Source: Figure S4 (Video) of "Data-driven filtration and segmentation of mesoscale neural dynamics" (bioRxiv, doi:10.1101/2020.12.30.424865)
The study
The authors image calcium activity through the skull across both cortical hemispheres of awake P21-22 mice on a rotating disk. They use Independent Component Analysis (ICA) to decompose the videos and to segment the cortical surface.

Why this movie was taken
It illustrates the filtering step. Snap25-GCaMP6s mice express the calcium indicator GCaMP6s in all neurons (brighter when calcium rises). Wide-field fluorescence was excited with blue light, and the video cropped to neural tissue (black: masked out). Components were classed as neural signal or artifact, and each class was rebuilt into a movie. Left: "Original Video". Centre: "Filtered Artifacts", rebuilt from artifact components. Right: "Neural Signal", the rebuilt filtered movie. A mean signal, filtered at 0.5 Hz, was re-added to the centre and right movies. Colour shows dF/F, from -0.15 (purple) to 0.35 (red). Real-time 1-minute excerpt; analysed recordings were at 10 Hz. The file has 1500 frames. Camera pixels were about 6.9 µm before resizing; no scale bar or clock.

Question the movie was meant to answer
What spatial patterns and changes over time appear in each of the three panels, and how do the panels differ?

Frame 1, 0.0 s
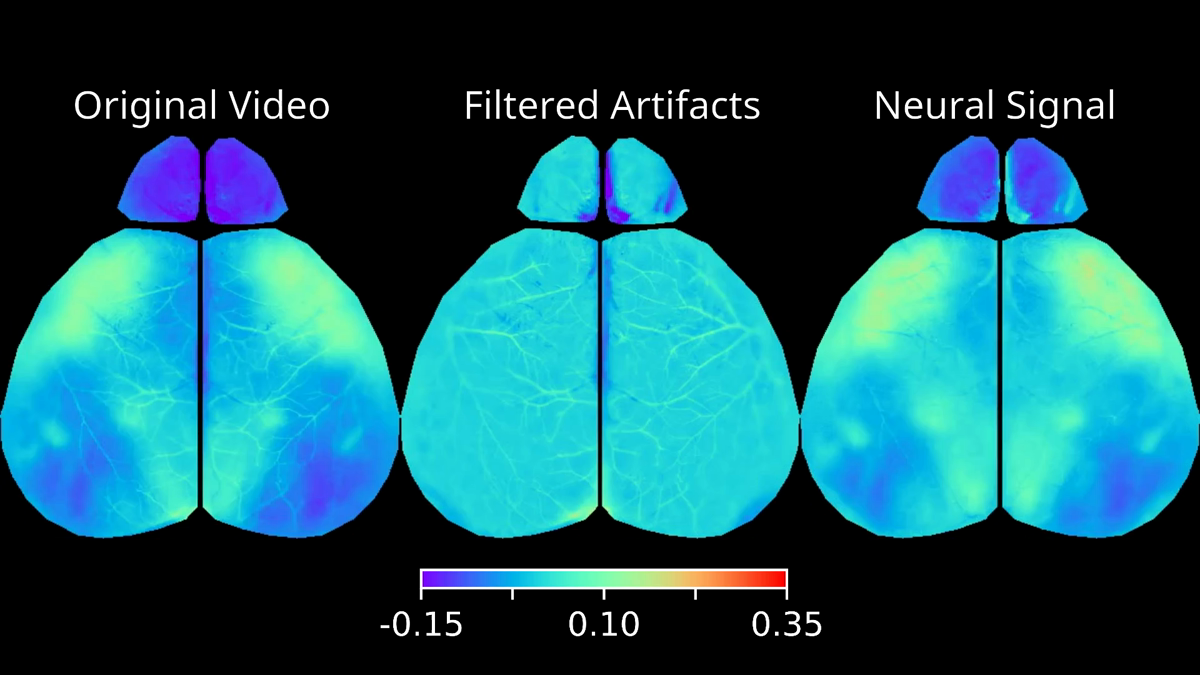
The dorsal cortex of an awake mouse is being filmed through the skull, with both hemispheres in view and the paired olfactory bulbs in front. All neurons carry GCaMP6s, so each point reports the pooled calcium of many cells, smoothed by the indicator's slow decay. Modelling of other pan-layer GCaMP mice gives layer 2/3 the largest share and layer 1 only a few percent, with light from deeper cells spread sideways (PMC7647397). Cortical areas are linked by local, thalamic and callosal connections, so mirror-image areas often activate together. Blood vessels overlie this tissue. Haemoglobin absorbs both excitation and emitted light, so changes in vessel calibre, blood volume or brain position can mimic activity; the experiment tests whether ICA can separate these from neural signal.

At this moment activity is regionally uneven and nearly bilateral. Frontolateral cortex, probably motor and anterior somatosensory areas, is raised on both sides, with a weaker posteromedial band near retrosplenial cortex and small paired lateral foci. Posterolateral cortex, probably including visual areas, and the bulbs lie below baseline, which means less than their average rather than silent. The neural reconstruction keeps these broad domains and loses most of the vessel pattern. The artifact reconstruction is nearly flat across the parenchyma but holds the branching vessels and the midline edge, as expected of a vascular or motion source.

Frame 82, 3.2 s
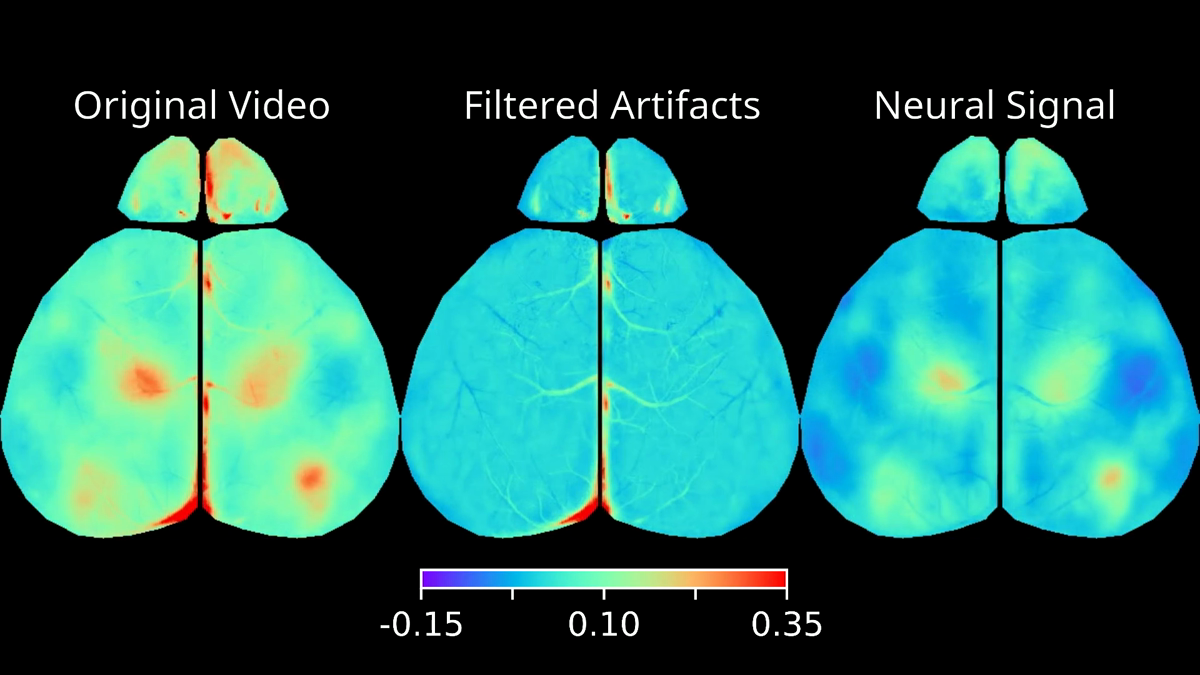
Cortical activity passes through several bilateral states in about three seconds. The frontolateral domains fade as signal falls cortex-wide by 0.6 s. By 1.1 s the pattern has reversed, with medial and posterior cortex raised and frontolateral cortex low. Probable visual cortex peaks on both sides at 1.7 s, near 0.16 dF/F, then largely fades by 2.3 s. A different network follows: from 2.4 s paired medial-parietal foci, probably hindlimb or trunk somatosensory cortex, grow above 0.2 by 3.2 s, with smaller posterior foci, stronger in one hemisphere. Lateral patches, perhaps whisker or face cortex, stay low. Shared thalamic or callosal drive could explain the symmetry; body movement could have triggered the switch, but no behaviour is shown.

The artifact reconstruction isolates a different event that begins with the parietal rise: the midline and posterior edge, where the large venous sinuses lie, brighten in a step at about 2.4 s. So sudden an onset fits brain displacement or rapid blood-volume change. The bulbs rise too. The neural panel drops the sinus event but keeps the foci; its background stays lower because filtering the mean removes the slow global rise. A central vessel is bright in the artifact panel and dark in the neural one.

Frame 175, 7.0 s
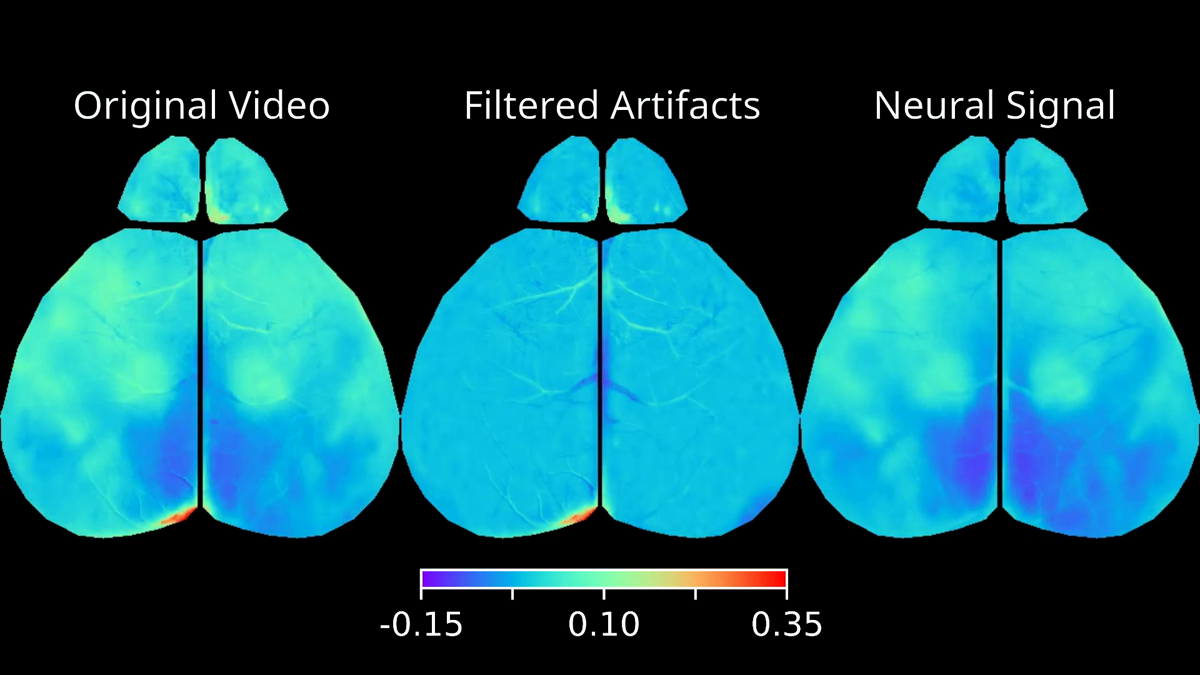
Medial-parietal and posterior cortex run through a cortex-wide bout of repeated surges, not a steady plateau. Parietal signal sags on both sides at 4.0 s, then within 0.7 s nearly the whole cortex climbs to a peak at 4.8 s, averaging about 0.19 dF/F with parietal and probable visual cores near 0.3. A second parietal surge follows at 6.0–6.3 s, and the signal drops out within 0.7 s. Each surge probably needs renewed firing. In GFP mice the haemodynamic change at running onset is only about 1% (PMC12119086), so blood alone is an unlikely source. The visual foci switch dominance: the hemisphere that was weaker at 3.2 s leads from about 4.3 s, so paired areas are coupled but not locked. Both bulbs peak briefly at 6.4 s, perhaps with sniffing. By 7.0 s retrosplenial cortex falls well below baseline while frontolateral cortex stays relatively raised, a partial return to the opening pattern; delayed blood-volume absorption could deepen the dip.

The artifact panel's midline sinus signal dims at 4.0 s, surges at 4.5–5.1 s, then weakens, and the midline turns dark by 7.0 s. These rapid swings favour brain movement over slow vasodilation alone. The neural panel's central-vessel remnant has the opposite sign, dark then light, suggesting over-subtraction.

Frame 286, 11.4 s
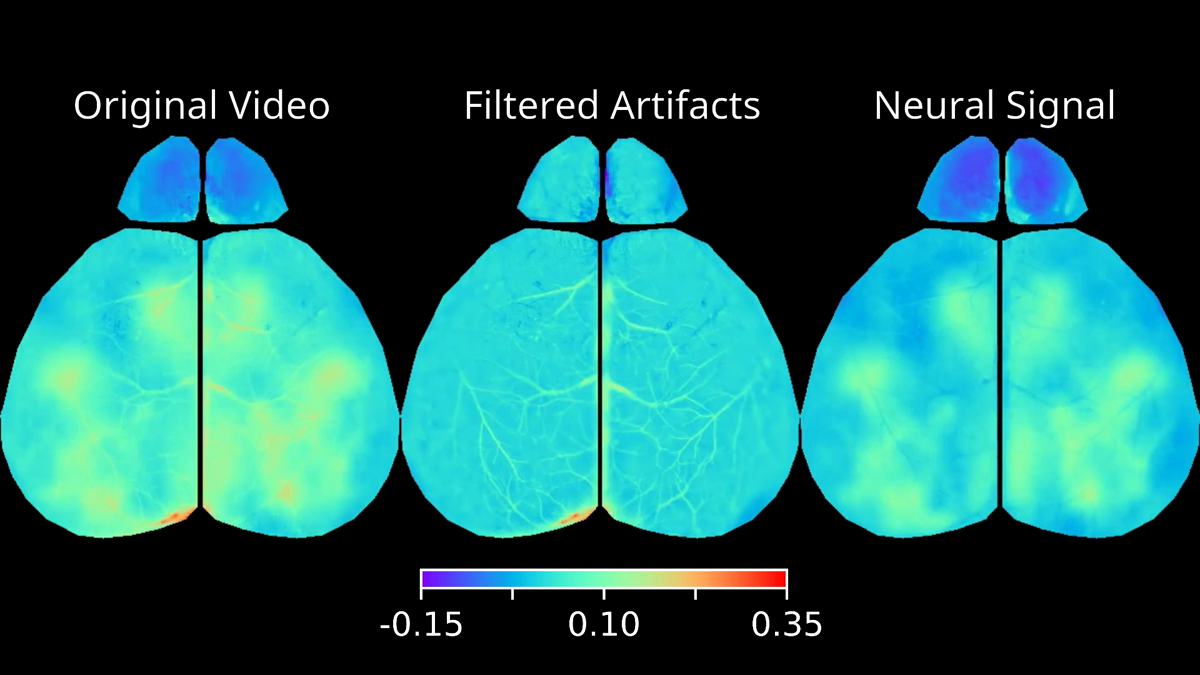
Cortical activity drops into a quiet state lasting about three seconds, then re-engages abruptly. The original signal falls in both hemispheres by 7.7 s, and the trough is deepest at 8.1–8.5 s, lowest in posterolateral, probably visual, cortex. Only small domains recruit: one posterolateral edge, then paired lateral, probably barrel, foci at 9.2–9.5 s. By 10.7 s retrosplenial and medial-parietal cortex activate together while frontolateral cortex stays low. After a brief dip at 11.1 s this gives way to paired medial frontal, lateral and posterior foci, as visual cortex joins and retrosplenial cortex is only partly raised. An arousal or movement onset could drive this sequence. The bulbs stay low, so they are not following the cortex.

The neural panel keeps these domains but much less of the global trough, which filtering the mean would remove whether neural or haemodynamic.

The artifact panel's whole vessel tree brightens from 9.2 s, most strongly at 10.7 s. In the original these vessels hardly change against their surroundings during that jump, and the neural panel's central vessel turns dark in step. The fast brightening is therefore mostly neural signal assigned to the wrong panel. Only a gradual rise in vessel contrast, seen in the original too, probably reflects falling blood absorption.

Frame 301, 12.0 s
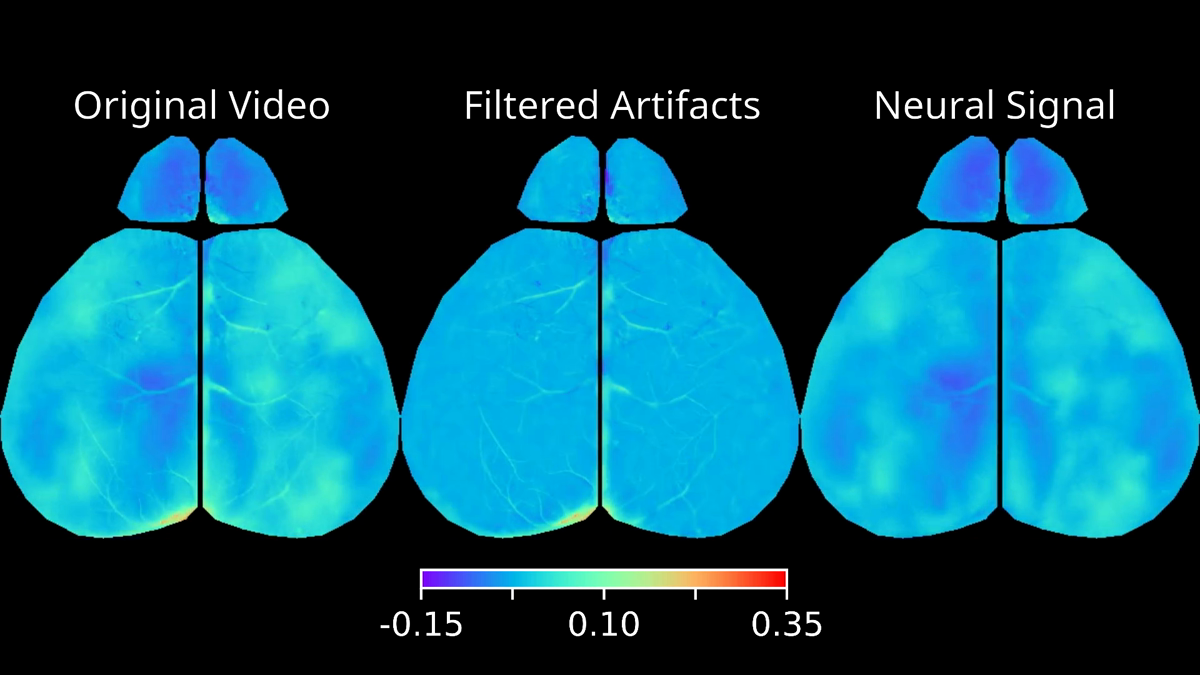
The cortex ends its activation bout within about half a second, region by region rather than all at once. The paired medial frontal and lateral, probably barrel, foci hold until about 11.5 s. Medial-parietal cortex then drops first, in one hemisphere by 11.6 s and more weakly in the other, while activity broadens posterolaterally at 11.8 s. By 12.0 s most cortex has fallen, leaving modest frontolateral and posterolateral domains, stronger in the hemisphere with the shallower trough. Withdrawal of a shared thalamic or arousal drive could explain this. The trough follows activation of the same region at 10.7 s, so reduced firing and delayed blood-volume absorption may both contribute.

The neural panel keeps the trough and the artifact panel does not. Both darken broadly because the re-added mean passes fast global changes, so the artifact panel's uniform fall is not itself artifact. Sinus and vessel signals also weaken. The neural panel's vessel remnant now appears light, matching the artifact's sign, so over-subtraction alone cannot explain it.

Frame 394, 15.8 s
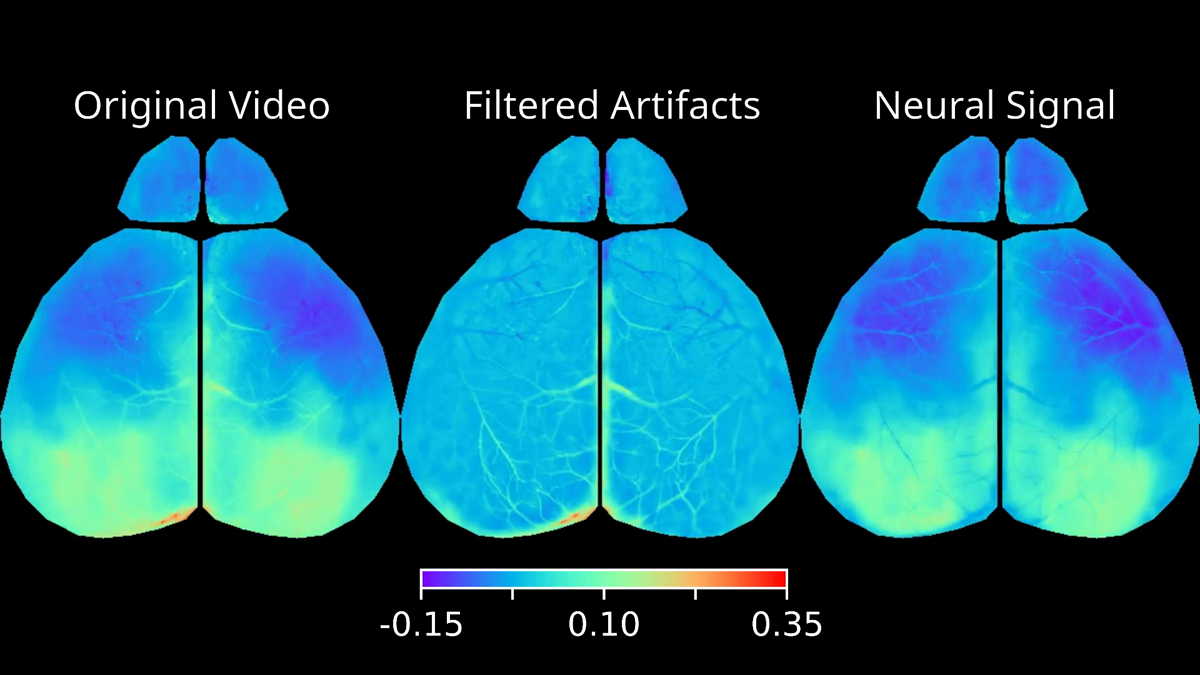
The cortex shuffles weak domains, then posterior cortex fires the sharpest burst so far. By 12.7 s frontolateral cortex, small paired parietal foci and posterior patches have re-engaged around a medial trough. Posterior activity favours one hemisphere at 13.3 s, and most cortex drops at 14.2 s. Probable visual cortex then sinks on both sides. A medial strip including retrosplenial cortex lights at 15.3 s, and about 0.1 s later retrosplenial and visual cortex jump together, to about 0.17 on both sides medially but 0.24 against 0.12 in the two visual areas. The hemispheres even out as the burst decays, leaving a symmetric visual activation at 15.8 s with frontolateral cortex well below baseline. So fast and regional a rise fits synchronous thalamic or callosal drive, with extra input to one side; the frontal fall is fast for GCaMP6s decay, so blood absorption may contribute.

The neural panel keeps this burst, but its vessels appear light over low frontal cortex and dark over active visual cortex, opposite to most vessels in the artifact panel. A uniform blood-volume change would not do this. Neural components probably under-represent signal over vessels, leaving the remainder in artifact components.

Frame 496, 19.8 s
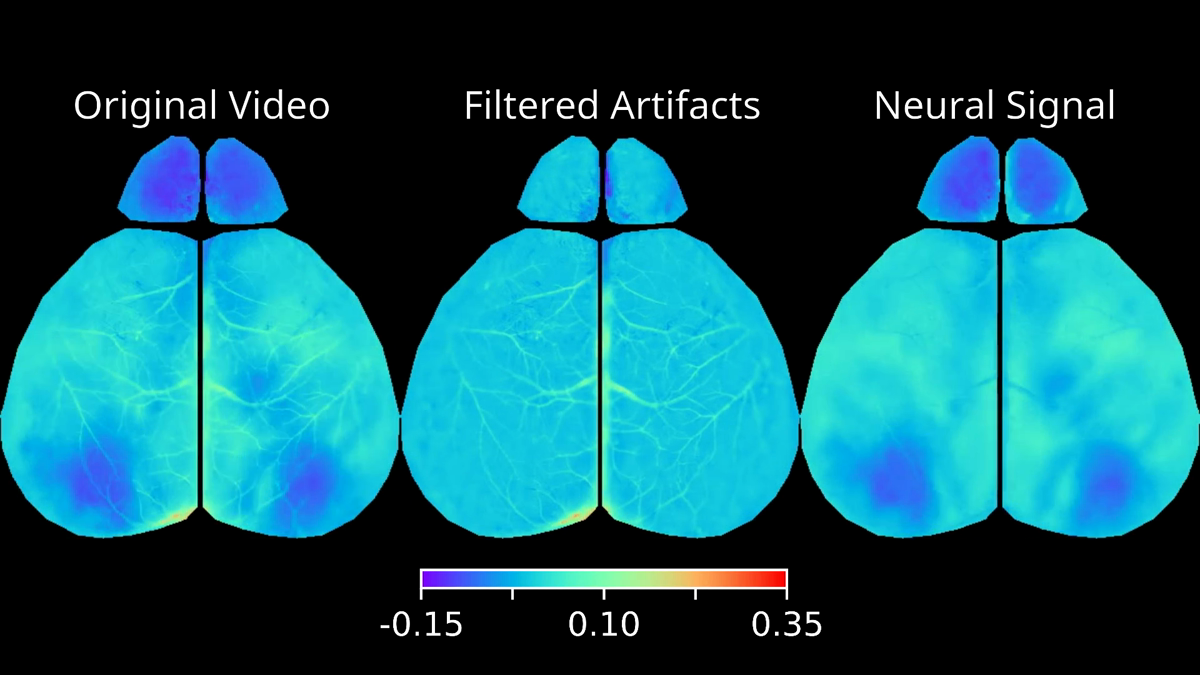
Visual cortex hands activity on to retrosplenial cortex, then posterior cortex collapses twice and recovers area by area. By 16.4 s visual activation breaks into patches, strongest along one posterolateral edge, while paired medial-parietal troughs open. At 16.8–17.1 s activity fills the medial strip, leaving small paired visual foci. Retrosplenial cortex then plunges on both sides by 17.8 s, recovers at 18.3 s while visual cortex stays low, and falls again by 18.8 s. This second trough is the broader one, joining retrosplenial, medial-parietal and visual cortex as frontal cortex stays raised. Medial cortex and paired lateral, probably barrel, areas recover by 19.2 s, while visual cortex stays low. The rebound between the troughs argues that firing itself was withdrawn and restored, probably with shared thalamic or arousal drive; delayed blood absorption may deepen the troughs.

The neural panel makes these troughs shallower. Its raised bulbs at 17.8–18.5 s probably reflect mean filtering, since the original bulbs stay below baseline.

In the artifact panel, the vessel tree fades during the trough, then returns, bright even over low visual cortex. The original shows it just as clearly and the neural panel holds little vessel trace, so here a vascular or motion source fits better than misassigned neural signal.

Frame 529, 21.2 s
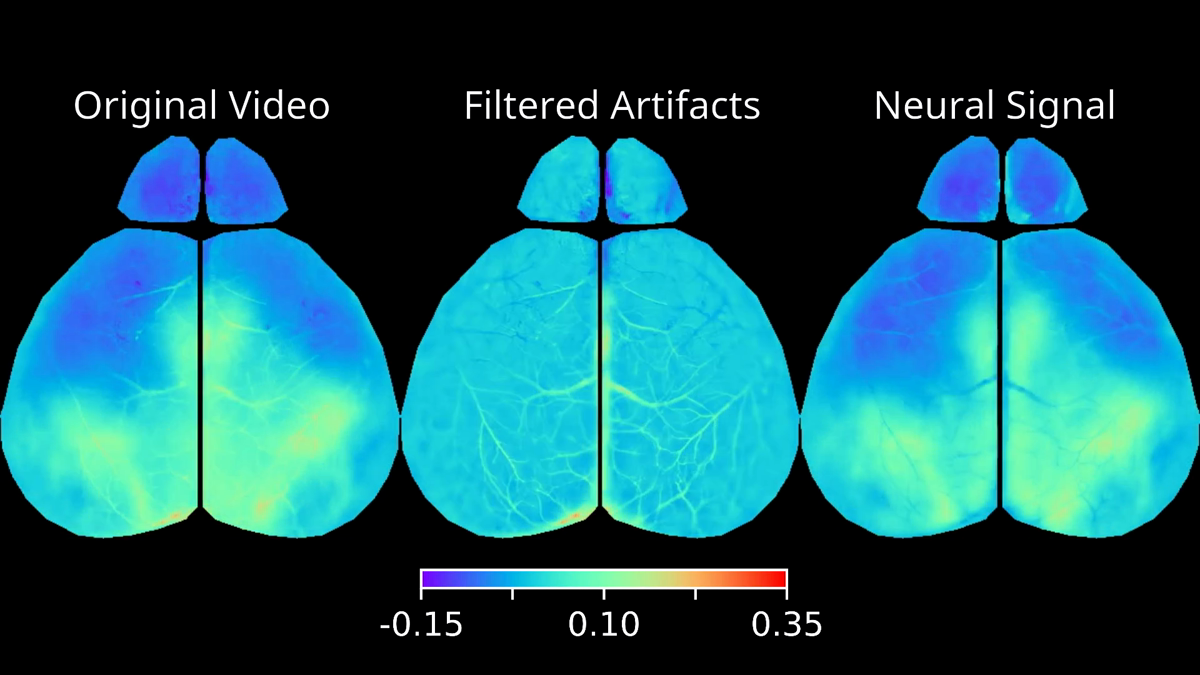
Parietal cortex fires a brief bilateral burst, then activity reorganises into a medial and posterior network. By 20.0 s paired medial-parietal foci, probably trunk or hindlimb somatosensory cortex, rise steeply, with a lateral extension in one hemisphere, and fade by 20.3 s. Visual cortex stays low meanwhile, so its drive is separable from that of its neighbours. Its trough shrinks first in one hemisphere. After a cortex-wide dip at 20.9 s, medial frontal and retrosplenial cortex and oblique posterior bands, perhaps parietal and higher visual areas, rise together by 21.2 s, while frontolateral cortex falls further. The visual troughs largely fill within 0.3 s, faster than blood volume usually clears, so renewed calcium entry probably contributes.

The neural panel follows these changes; the artifact panel keeps a nearly fixed vessel tree, dimming with the global dip. In the neural panel, vessels are again light over low frontal cortex and dark over active medial cortex, supporting under-represented signal over vessels.

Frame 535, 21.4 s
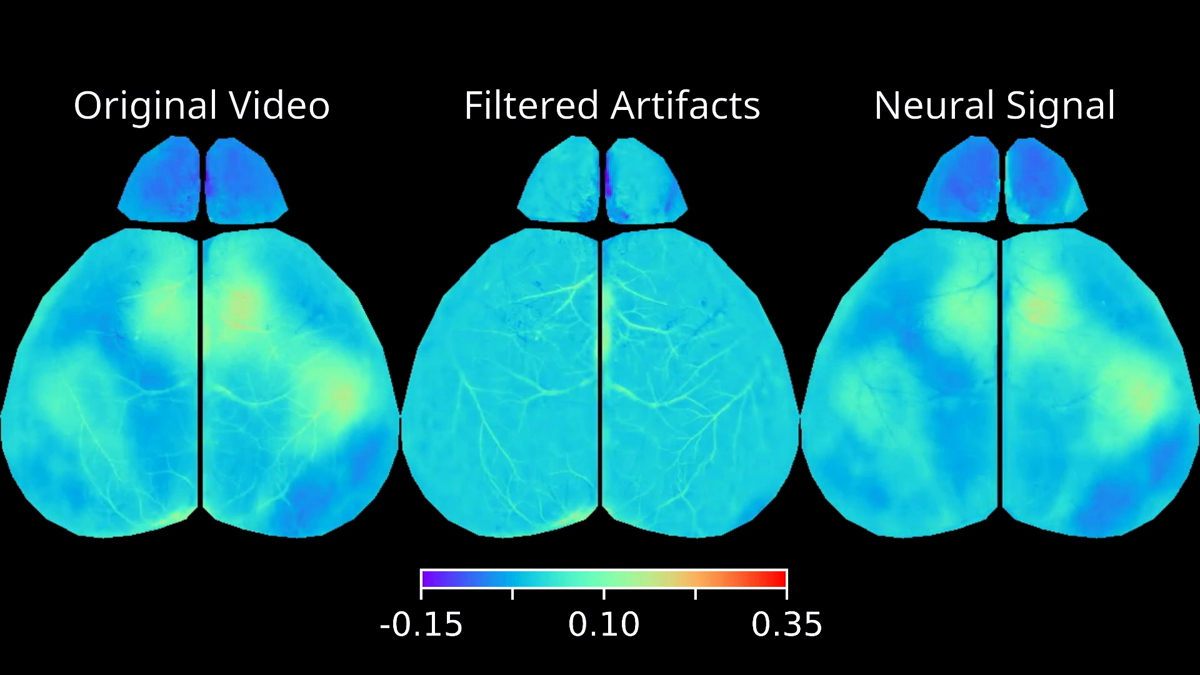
The medial and posterior network seen at 21.2 s strengthens slightly, then gives way to paired medial frontal foci, probably secondary motor cortex, and lateral foci, perhaps barrel cortex. Retrosplenial cortex and the oblique posterior bands drop on both sides while frontolateral cortex recovers toward baseline. One hemisphere has the stronger frontal and lateral foci and the deeper posterolateral, probably visual, trough, so the paired areas share timing but not amplitude. A sensorimotor drive linked to movement or whisking could do this, though no behaviour is shown.

The posterior fall, within about 0.2 s, is faster than GCaMP6s usually decays. The neural panel retains it, so absorption may contribute, or repeated frames may hide elapsed time; that also weakens my rate argument for the visual recovery at 21.2 s.

In the artifact panel, frontal vessels brighten as posterior medial vessels and the posterior sinus dim, tracking the activity forward. The neural panel's vessels are dark over the active frontal cortex, again supporting misassigned neural signal.

